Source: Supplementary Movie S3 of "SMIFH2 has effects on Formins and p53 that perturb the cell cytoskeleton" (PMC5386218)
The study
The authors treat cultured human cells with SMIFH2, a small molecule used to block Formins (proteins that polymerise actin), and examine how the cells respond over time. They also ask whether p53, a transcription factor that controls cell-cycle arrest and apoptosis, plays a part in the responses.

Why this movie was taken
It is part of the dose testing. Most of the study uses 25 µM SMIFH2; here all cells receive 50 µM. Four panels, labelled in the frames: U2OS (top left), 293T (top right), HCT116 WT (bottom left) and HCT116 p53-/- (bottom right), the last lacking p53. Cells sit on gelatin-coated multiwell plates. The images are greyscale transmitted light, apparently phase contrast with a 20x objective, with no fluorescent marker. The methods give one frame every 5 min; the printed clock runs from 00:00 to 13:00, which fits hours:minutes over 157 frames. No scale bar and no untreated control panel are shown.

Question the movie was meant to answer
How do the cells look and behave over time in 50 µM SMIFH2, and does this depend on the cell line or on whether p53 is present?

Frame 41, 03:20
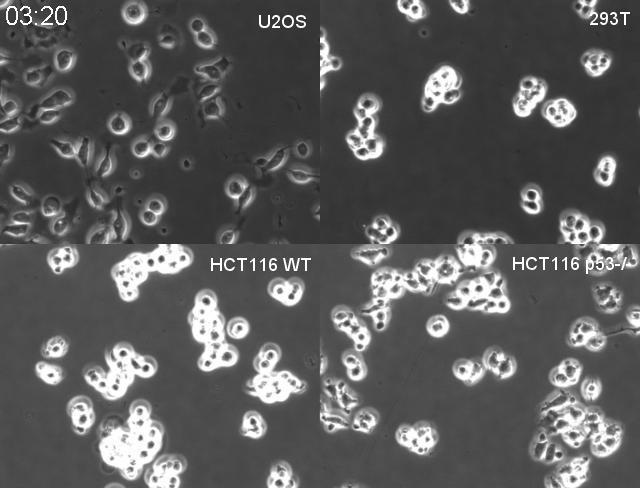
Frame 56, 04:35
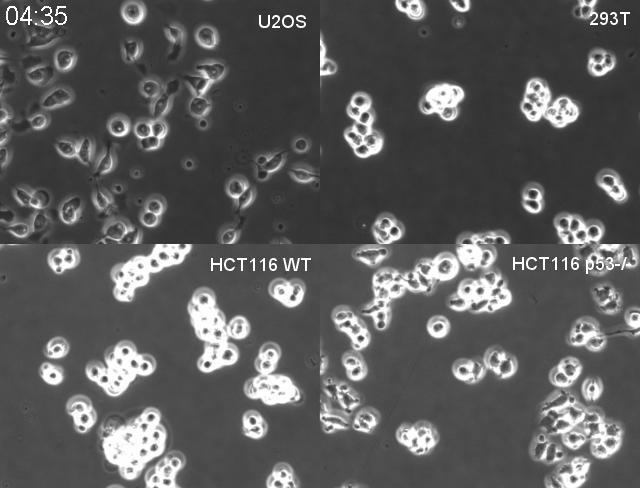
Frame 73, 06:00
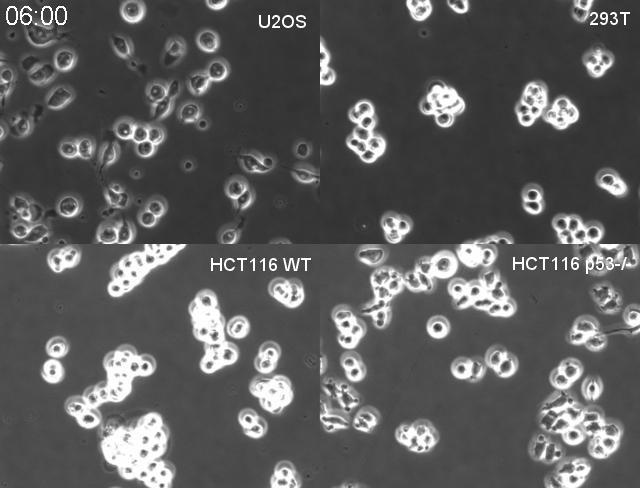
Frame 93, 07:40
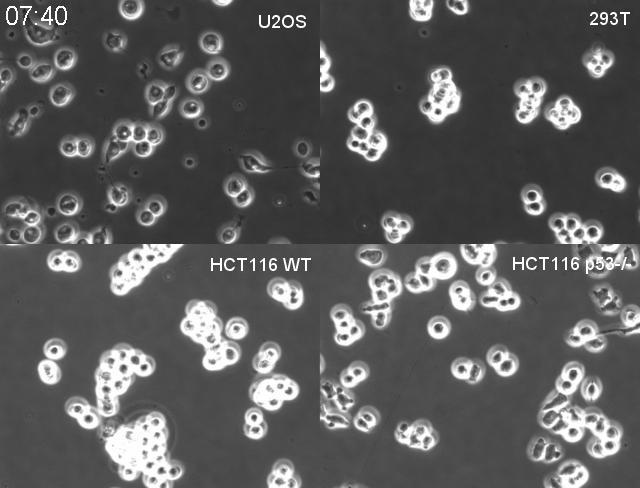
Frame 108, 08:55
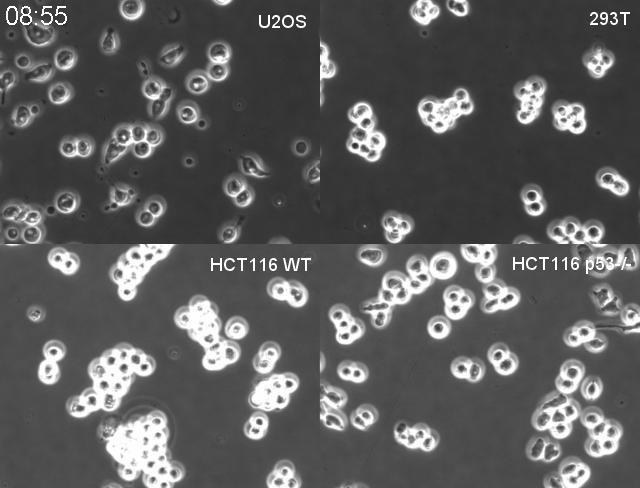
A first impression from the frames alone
Compaction turns into loosening at about the same hours in three separate cultures. Seen: cell groups in all three clustered lines first gather, then open in one window. The WT island extends a chain at about 05:20-06:15. The middle 293T cluster narrows into a column at 06:00-06:15, and the largest 293T cluster pushes cells out of its compact mass from about 06:15-06:40. The upper p53-/- cluster stretches and splits at about 06:15-07:40. The notes report these events one by one and not as a shared phase. Inference: these are presumably separate wells, so one local fluid jolt should not reach all of them, and a common cause tied to time in drug is possible. According to the notes, 25 µM cells recover between about 06:00 and 10:00, so the loosening could be an aborted version of that recovery as free drug declines. Slow failure of cell-cell junctions, or a plate-wide temperature or stage disturbance, are alternatives.

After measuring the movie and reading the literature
Drugged cell clusters rearrange without a shared phase
Only 6 of 30 tracked cell groups in 50 µM SMIFH2 tightened and then reopened by about 8.5 hours, and outside the four groups first noticed there is no significant bunching of reopening at 5-8 hours, so a loosening phase shared by all three cultures is not shown, although a weak one limited to some cultures cannot be excluded.

The tests that would settle this, more fields and renewed or removed 50 µM drug, cannot be run on this movie. What can be tested is whether the four groups that caught the first reader's eye represent their cultures.

The four events are there, but differ in kind. The largest 293T cluster tightens until about 4 hours and re-expands. The middle 293T cluster becomes a column without having compacted. The WT island swings out a chain and folds it back. The upper p53-null group parts near frames 88-92 and goes on opening.

Across 30 tracked groups or single cells, only 6 compact and then reopen, two in each line, with their tightest points anywhere from 3.2 to 7.8 hours. In the claimed window 13 of 30 grow and 8 of 30 shrink.

Timing gives a mixed answer. My first test found no excess (10 of 21), but early rounding had diluted it. Starting at 2 hours, 12 of 18 enlargements fall in the window, more than the 7.5 expected (P = 0.029). This speaks for the first reader, but the window was chosen from four of these groups. Without them it is 8 of 14 (P = 0.18), and average growth of the other 26 groups is not above chance (P = 0.62). The p53-null line contributes 1 of 5. The test would usually have found a 10 % enlargement in half of the groups, but could miss a smaller or rarer one. So a common phase in all three lines is not supported; a partial one in WT or 293T stays possible. Overall motion also follows a different course in each line, and a general synchrony test found only marginal agreement in spread, peaking later than the window.

Recovery is a poor cause. In 25 µM U2OS the rounded signal falls after 5 hours; in 50 µM U2OS it only rises to a plateau, with the caveat of one field each and different contrast. The clustered cells never respread. Repeated 25 µM dosing in the source likewise keeps U2OS rounded. Stage jitter is not shared between panels; temperature is unknown.

I favour scattered rearrangement of poorly attached, rounded groups; that mechanism is inference. The source reports only p53-independent death. The nearest paper I opened describes disorganised ovarian spheroids at 10 µM, and nothing firmly new is left beyond it.

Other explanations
1) Aborted recovery as drug declines (about 5 %). Not directly tested: no fresh-drug or washout movie at 50 µM. For: source evidence for intracellular decay and recovery by 16 h at 25 µM. Against: in 25 µM U2OS the bright, rounded fraction of pixels peaks at 0.135 at 5 h and falls to 0.054 at 14 h; in 50 µM U2OS it rises to a 0.16 plateau by 13 h (one field each, movies of different contrast). Clustered cells stay round rather than respreading.
2) Slow junction failure as common cause (about 10 %, may overlap with a partial phase). For: the upper p53-/- group parts and keeps opening. Against: other contacts persist, and 8 of 30 groups tighten. No junction marker, so untested.
3) Plate-wide disturbance (about 5 %). Jitter is uncorrelated between panels and motion changes at different hours. Temperature unrecorded; flow in one well not excluded.

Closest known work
Nearest: PMC3938721 (opened in passages): 10 µM SMIFH2 or mDia2 depletion gives disorganised ovarian cancer spheroids, with ragged edges and loosely attached cells on mDia2 depletion. Same: formin block weakens group order. Different: 48-h spheroid formation, no timed phase. What would be left as new is only a timed reopening, which is not established here.
PMC5386218 (source, opened): cytoskeletal cycles and recovery at 25 µM, death at 50 µM.
PMC10218792 (review, passages): cytotoxicity, blebs at 6 h in 30 µM, reversible effects.
PMC8121067 (passages): SMIFH2 inhibits myosins, a possible influence on compaction.

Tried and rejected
Loose segmentation merged neighbours and halos; fixed boxes gave false hull jumps; replaced by propagated labels. My first timing test was diluted by 5 rises pinned to the 1-h start of the search; redone from 2 h, it moves toward the first reader. Power test in a check was faulty (a false step appended to each series) and was redone. Displacement correlation of 0.25 in WT is confounded by stage jitter, so not used as evidence of flow. Whole-movie activity correlation is dominated by the early decline. The 3 % and 5 % cut-offs and windows are my choices and P values are uncorrected.

